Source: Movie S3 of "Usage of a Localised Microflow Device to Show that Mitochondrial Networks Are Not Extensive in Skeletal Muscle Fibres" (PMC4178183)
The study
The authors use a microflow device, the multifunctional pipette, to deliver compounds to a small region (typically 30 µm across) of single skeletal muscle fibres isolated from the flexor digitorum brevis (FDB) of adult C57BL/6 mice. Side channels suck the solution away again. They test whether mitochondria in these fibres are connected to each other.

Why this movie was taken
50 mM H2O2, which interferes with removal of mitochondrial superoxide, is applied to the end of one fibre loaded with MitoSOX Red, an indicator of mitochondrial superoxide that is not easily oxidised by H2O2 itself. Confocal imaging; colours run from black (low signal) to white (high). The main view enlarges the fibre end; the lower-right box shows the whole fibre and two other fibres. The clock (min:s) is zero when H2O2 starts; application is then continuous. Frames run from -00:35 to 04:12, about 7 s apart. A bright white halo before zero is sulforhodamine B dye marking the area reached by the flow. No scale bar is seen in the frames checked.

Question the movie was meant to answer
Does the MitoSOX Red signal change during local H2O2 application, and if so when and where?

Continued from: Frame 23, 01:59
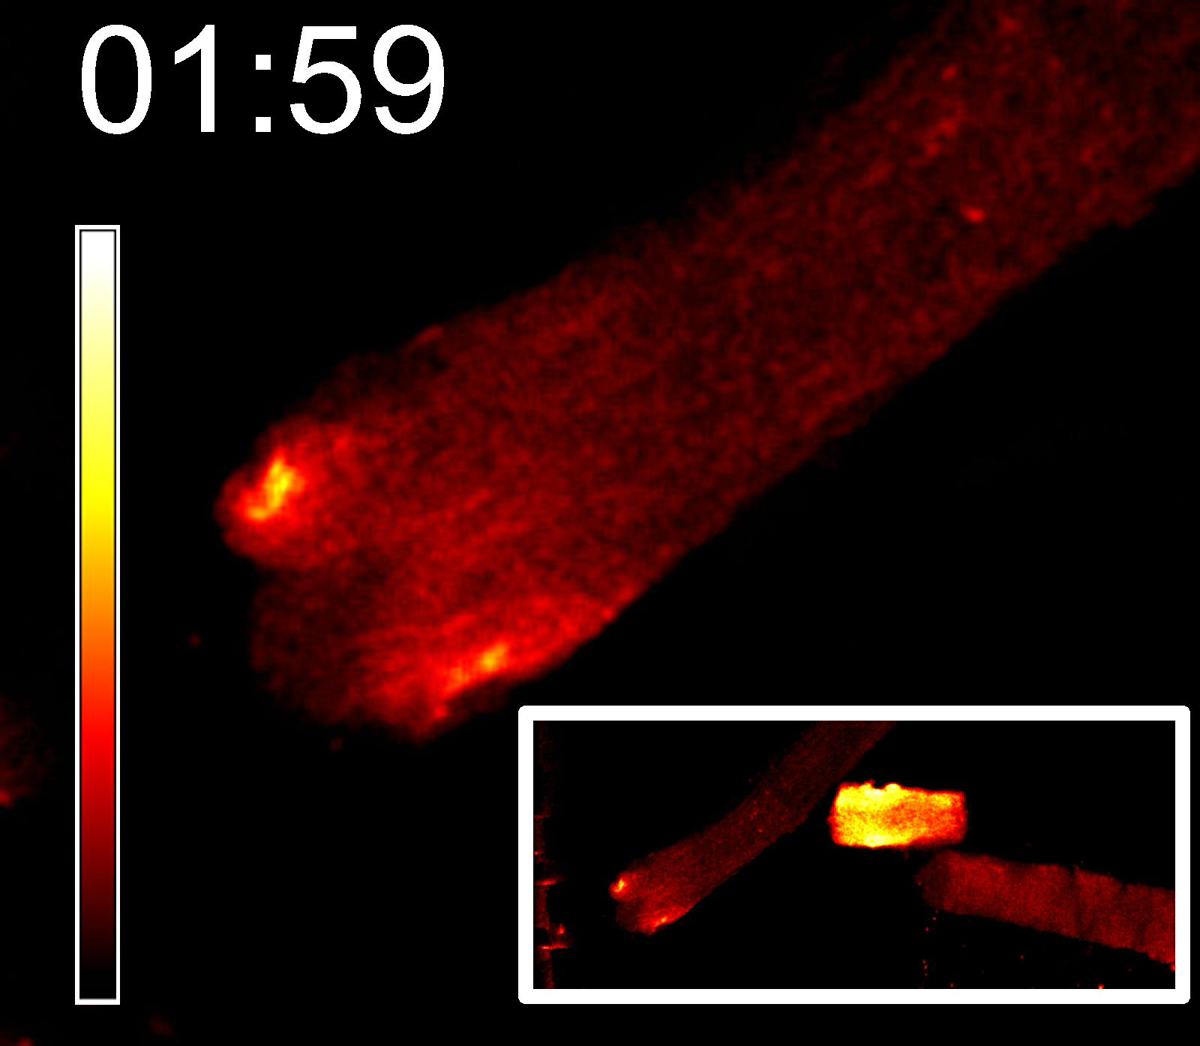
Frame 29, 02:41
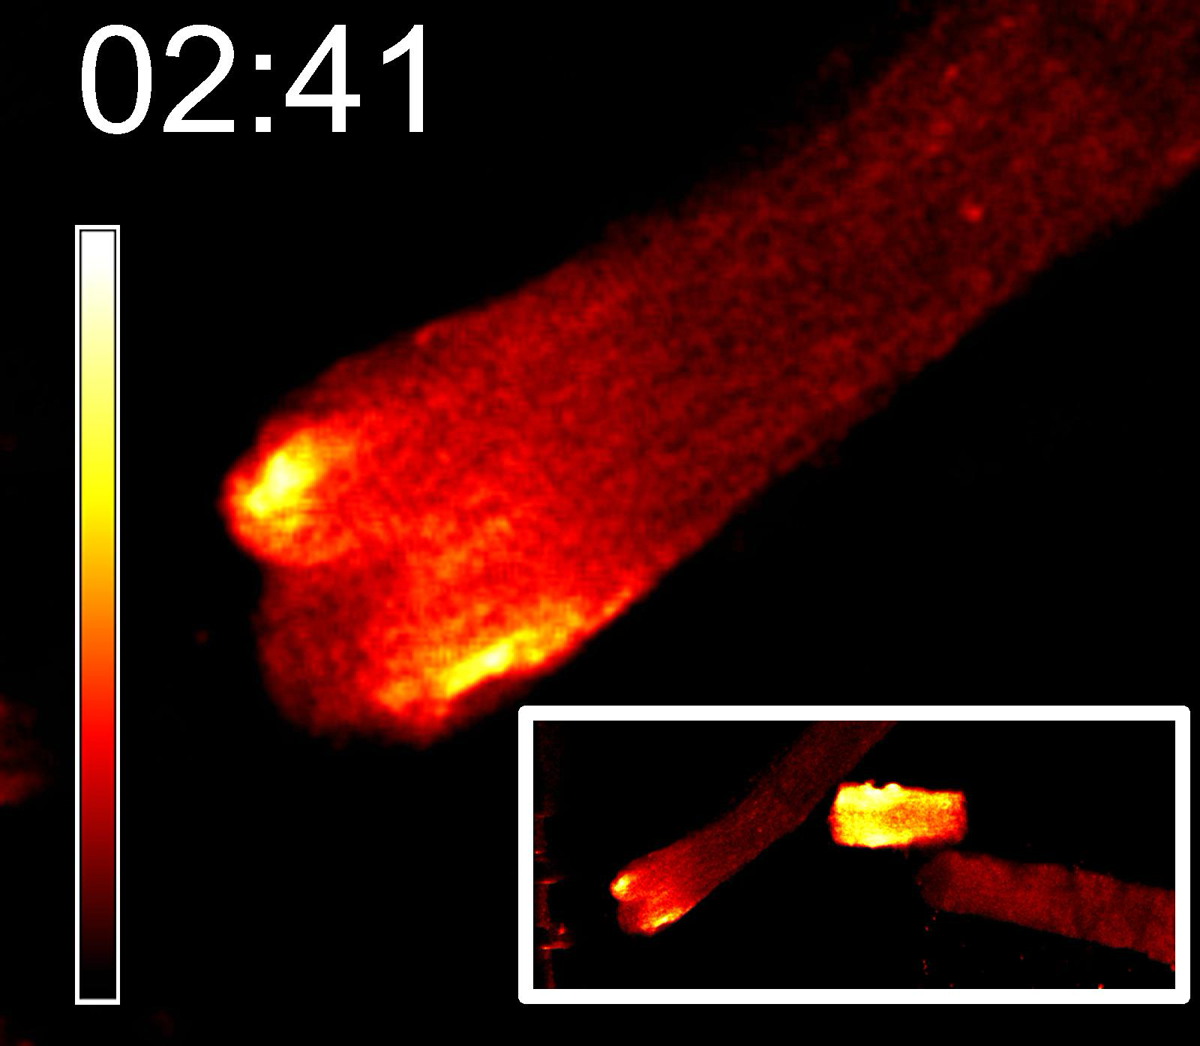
The exposed end is now clearly in oxidative overload: its mitochondria keep oxidising MitoSOX Red fast, and a much weaker rise has begun to extend down the shaft. The upper prong and lower margin brighten almost step by step from 02:06, with only a slight pause around 02:34, and the interior between them rises too. With the tip's outline nearly constant, focus no longer explains the trend. Near the tip the core has reached about four times its resting level; beyond two fibre widths the shaft is up by roughly a quarter, while the intact neighbour does not brighten. The shaft spots do not sharpen, so focus is an unlikely cause of that small gain.

H2O2 is probably exhausting removal capacity and perhaps damaging the respiratory chain so it leaks more. Oxidised probe may also be leaving depolarised mitochondria and brightening on nuclear DNA, which could explain the elongated marginal patch.

The response therefore reaches farther inward, but as a smooth, weakening gradient without a sharp front. Diffusion of H2O2, or of oxidised probe released at the end, would suffice. The lower prong's extreme end remains dimmer, suggesting fewer mitochondria in focus or uneven delivery. A relay between mitochondria is not needed to explain this, though it is not excluded.

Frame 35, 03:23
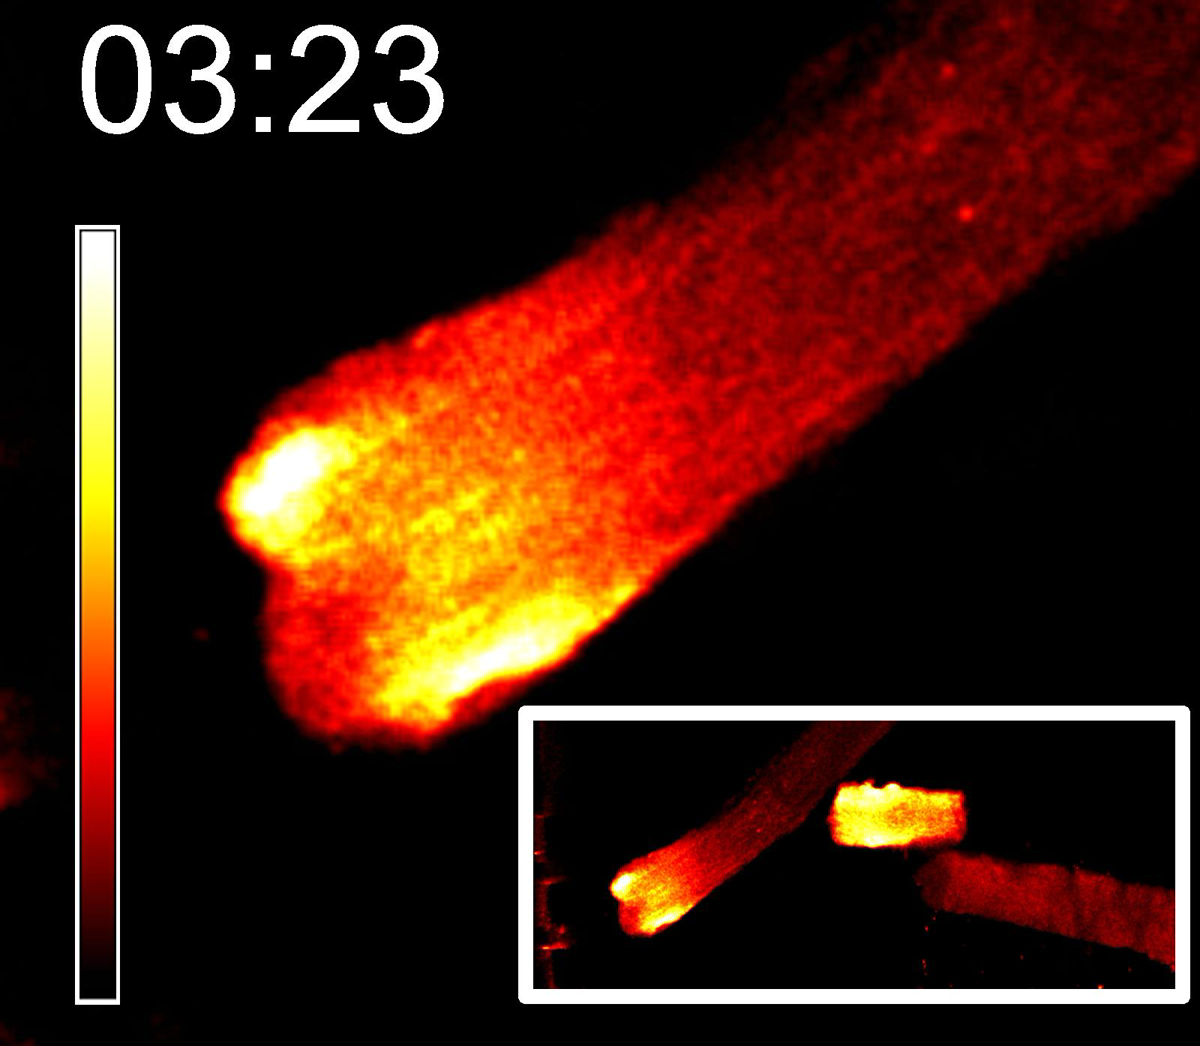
The exposed end is sinking deeper into oxidative overload, and its interior mitochondria are now strongly involved. MitoSOX Red climbs in the fibre's core between the two bright patches, where lengthwise streaks again suggest mitochondrial rows between myofibrils, so the response is not only a matter of nuclei or a few dense clusters. The patches reach the top of the scale, so further oxidation there may be under-read.

The rise dips at 03:02 and 03:16; both neighbours dim then too, so focus or detection is likelier than recovering antioxidant defence. The outline and shaft landmarks hold, so contraction is not concentrating the probe.

Oxidation also reaches farther inward. The signal still falls to half within little more than one fibre width, but that distance has lengthened by nearly a fifth since 02:41. Just past the fall-off the shaft has nearly doubled over the same 42 s, about as steeply in proportion as the core, and more than two widths away it is about half again above rest. The intact neighbour is unchanged, so this is the fibre's own response. Its steady weakening with distance fits spreading of H2O2 or released oxidised probe better than a self-renewing wave, which should keep its strength. A weak or slow mitochondrial relay would look similar and cannot be ruled out.

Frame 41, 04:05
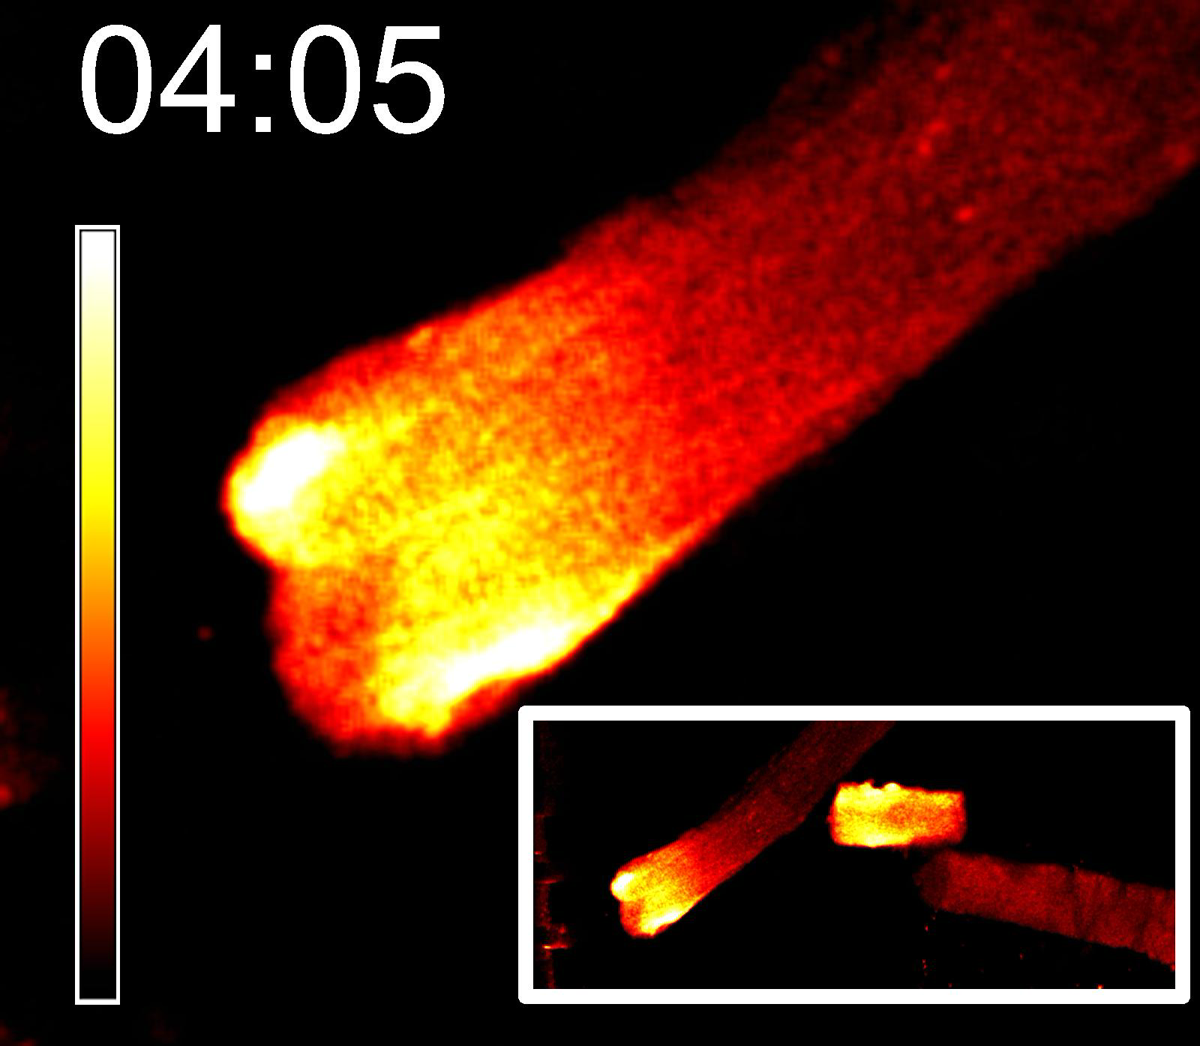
The exposed end is still losing control of its superoxide; the overload now fills most of the fibre's width near the tip while weaker oxidation keeps building along the shaft. MitoSOX Red dips at 03:30, rises at 03:37, eases back at 03:44, then steps up by 03:58 and holds at 04:05. The core fills in between the two saturated patches, and the upper flank, which had lagged, brightens too.

The steep part of the fall-off, a little over one fibre width in, moves inward only slightly during these 42 s, but the shaft there gains about a fifth along both margins and the middle, in step with the core. Farther along, more than two widths from the tip, the signal also edges up while the intact neighbour stays at its resting level. The whole gradient is therefore being scaled up and stretched a little, rather than held behind a fixed boundary. Continued local supply, with H2O2 or oxidised probe leaking inward, would produce this; mitochondria relaying oxidation weakly to one another could add to it.

The end shifts slightly and the upper outline becomes stepped near the fall-off. Shaft landmarks keep their distance from those on the upper flank, so contraction is not evident, and flow, focus or brightening of a previously dim flank is likelier. The lower prong's extreme end still lags.

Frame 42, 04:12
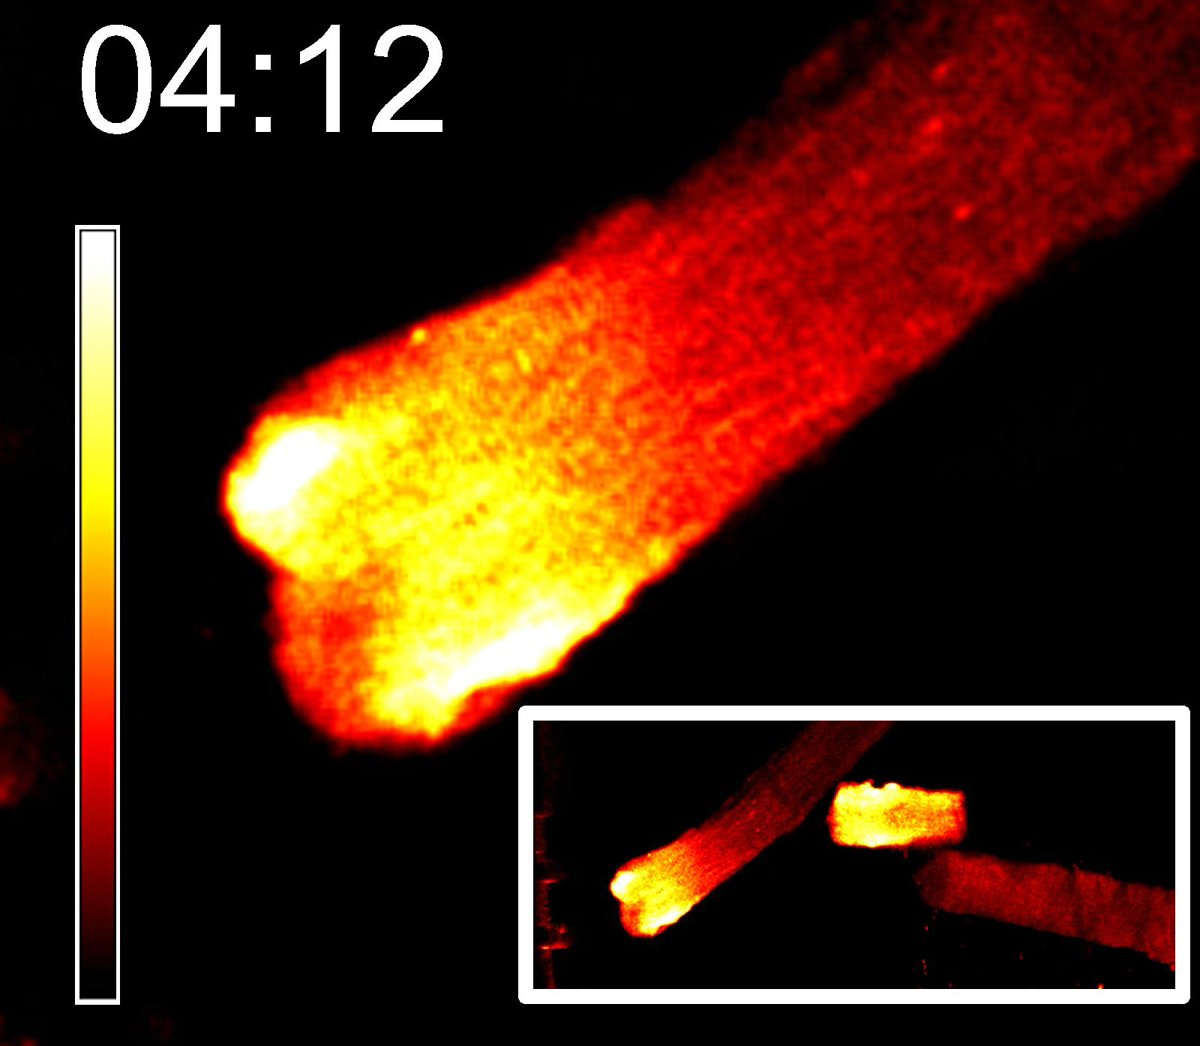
The exposed end remains in superoxide overload as the movie closes, with a graded, much weaker oxidation reaching well up the fibre. The core, upper flank and shaft brighten again, but both neighbours also read higher in this frame, so most of the 7 s step is probably focus or detection. The gain along the lower margin near the fall-off persists. The stepped upper outline persists while landmarks hold their spacing, so progressive contraction is not evident.

Over the whole application, the end was quiet for about 50 s, rose tentatively from about 01:00, and climbed clearly after 01:45. The shaft followed later and less with distance: a detectable rise about two to two and a half fibre widths from the tip came only at roughly 02:00 to 02:20, and by the end that region had about doubled while the core had risen some eightfold. The intact neighbour finished at its resting level, so neither scanning nor a general gain in signal explains it.

This pattern fits a strong local response with passive inward spread of H2O2 or oxidised probe. It argues against an efficient relay that would carry strong oxidation along the fibre within four minutes, but cannot exclude a weak one, short-range links or connections that do not carry superoxide.

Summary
A muscle fibre keeps mitochondrial superoxide low while superoxide dismutase and peroxidases match electron leak from the respiratory chain. MitoSOX Red accumulates as oxidised probe, so a rise reports that this balance is failing. From -00:35 to -00:07 the fibre was at rest. The dye test (-00:21 to -00:14) displaced its end reversibly without a lasting rise in signal. During H2O2 the end stayed quiet for about 50 s, rose tentatively from about 01:00, and climbed clearly after 01:45. Two patches at the tip brightened first; by 03:23 they were saturated and the core between them had joined in. By 04:12 most of the fibre's width near the end was bright, the core about eight times its resting level. The response weakened steeply with distance but was not held at a boundary: the distance over which it fell to half lengthened by about a third between 01:59 and 04:12, and the shaft more than two fibre widths away roughly doubled, starting a minute or so after the end. The intact neighbour ended at its resting level. Probably H2O2 overwhelmed removal locally, and H2O2 or released oxidised probe then spread inward with losses.

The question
Yes: MitoSOX Red rises during local H2O2, first and by far most at the exposed end, after a delay, with a later and weaker rise along the shaft. The movie answers this clearly for this fibre. Frames at -00:35 and 00:00 give the baseline, 01:17 shows an uncertain onset, and 03:23 and 04:12 show the large rise at the end and the smaller one beyond it. The exact onset is less certain because focus shifted, and saturation hides how far the patches rose.

On mitochondrial connection the answer is partial. Strong oxidation stays near the end, which argues against an efficient long-range relay within four minutes. The graded spread, however, means the response is not strictly local, and diffusion cannot be told from a weak relay here. In the paper's companion movie of another fibre, locally applied FCCP depolarises the end within 14 to 35 s, and mitochondria beyond about 1.2 fibre widths keep their signal for over four minutes, so membrane potential was better confined there than oxidation is here. H2O2 delivery is unseen, and continuous flow without H2O2 was not tested in this movie.

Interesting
1. The tip's two patches lead the response, while the lower prong's extreme end lags. The patches could be nuclei binding oxidised probe released from depolarised mitochondria, or dense mitochondrial clusters. In FDB fibres MitoSOX is normally absent from nuclei (PMC4038480), but strong mitochondrial superoxide production makes it stain nuclei in other cells (PMC6278870). Confidence: high for the pattern, low for its cause. Test: add a DNA stain and a membrane-potential dye, and map delivery with a tracer.

2. The response follows a lag of roughly a minute, then keeps climbing. Slow probe accumulation, slow delivery or progressive damage to the respiratory chain and its defences could cause it. Peroxidases coping unaided for a minute seems less likely at 50 mM, because cultured human cells lose control of internal H2O2 at about 40 µM outside (PMC4891068). Confidence: moderate for the lag, low for its mechanism. Test: vary the H2O2 dose, inhibit thioredoxin reductase or catalase, and follow matrix redox with a targeted roGFP.

3. A weak rise spreads along the shaft, later and smaller with distance. H2O2 may diffuse inward while leaking out through the membrane; oxidised probe may escape mitochondria and diffuse; retrieval by the side channels may be imperfect; or mitochondria may pass on a weak signal. Confidence: high that the shaft rises, since the neighbour does not; low on why. Test: image cytosolic HyPer7 alongside MitoSOX Red with co-delivered dye, stop the flow midway, and repeat with an uncoupler or a superoxide scavenger in the shaft.

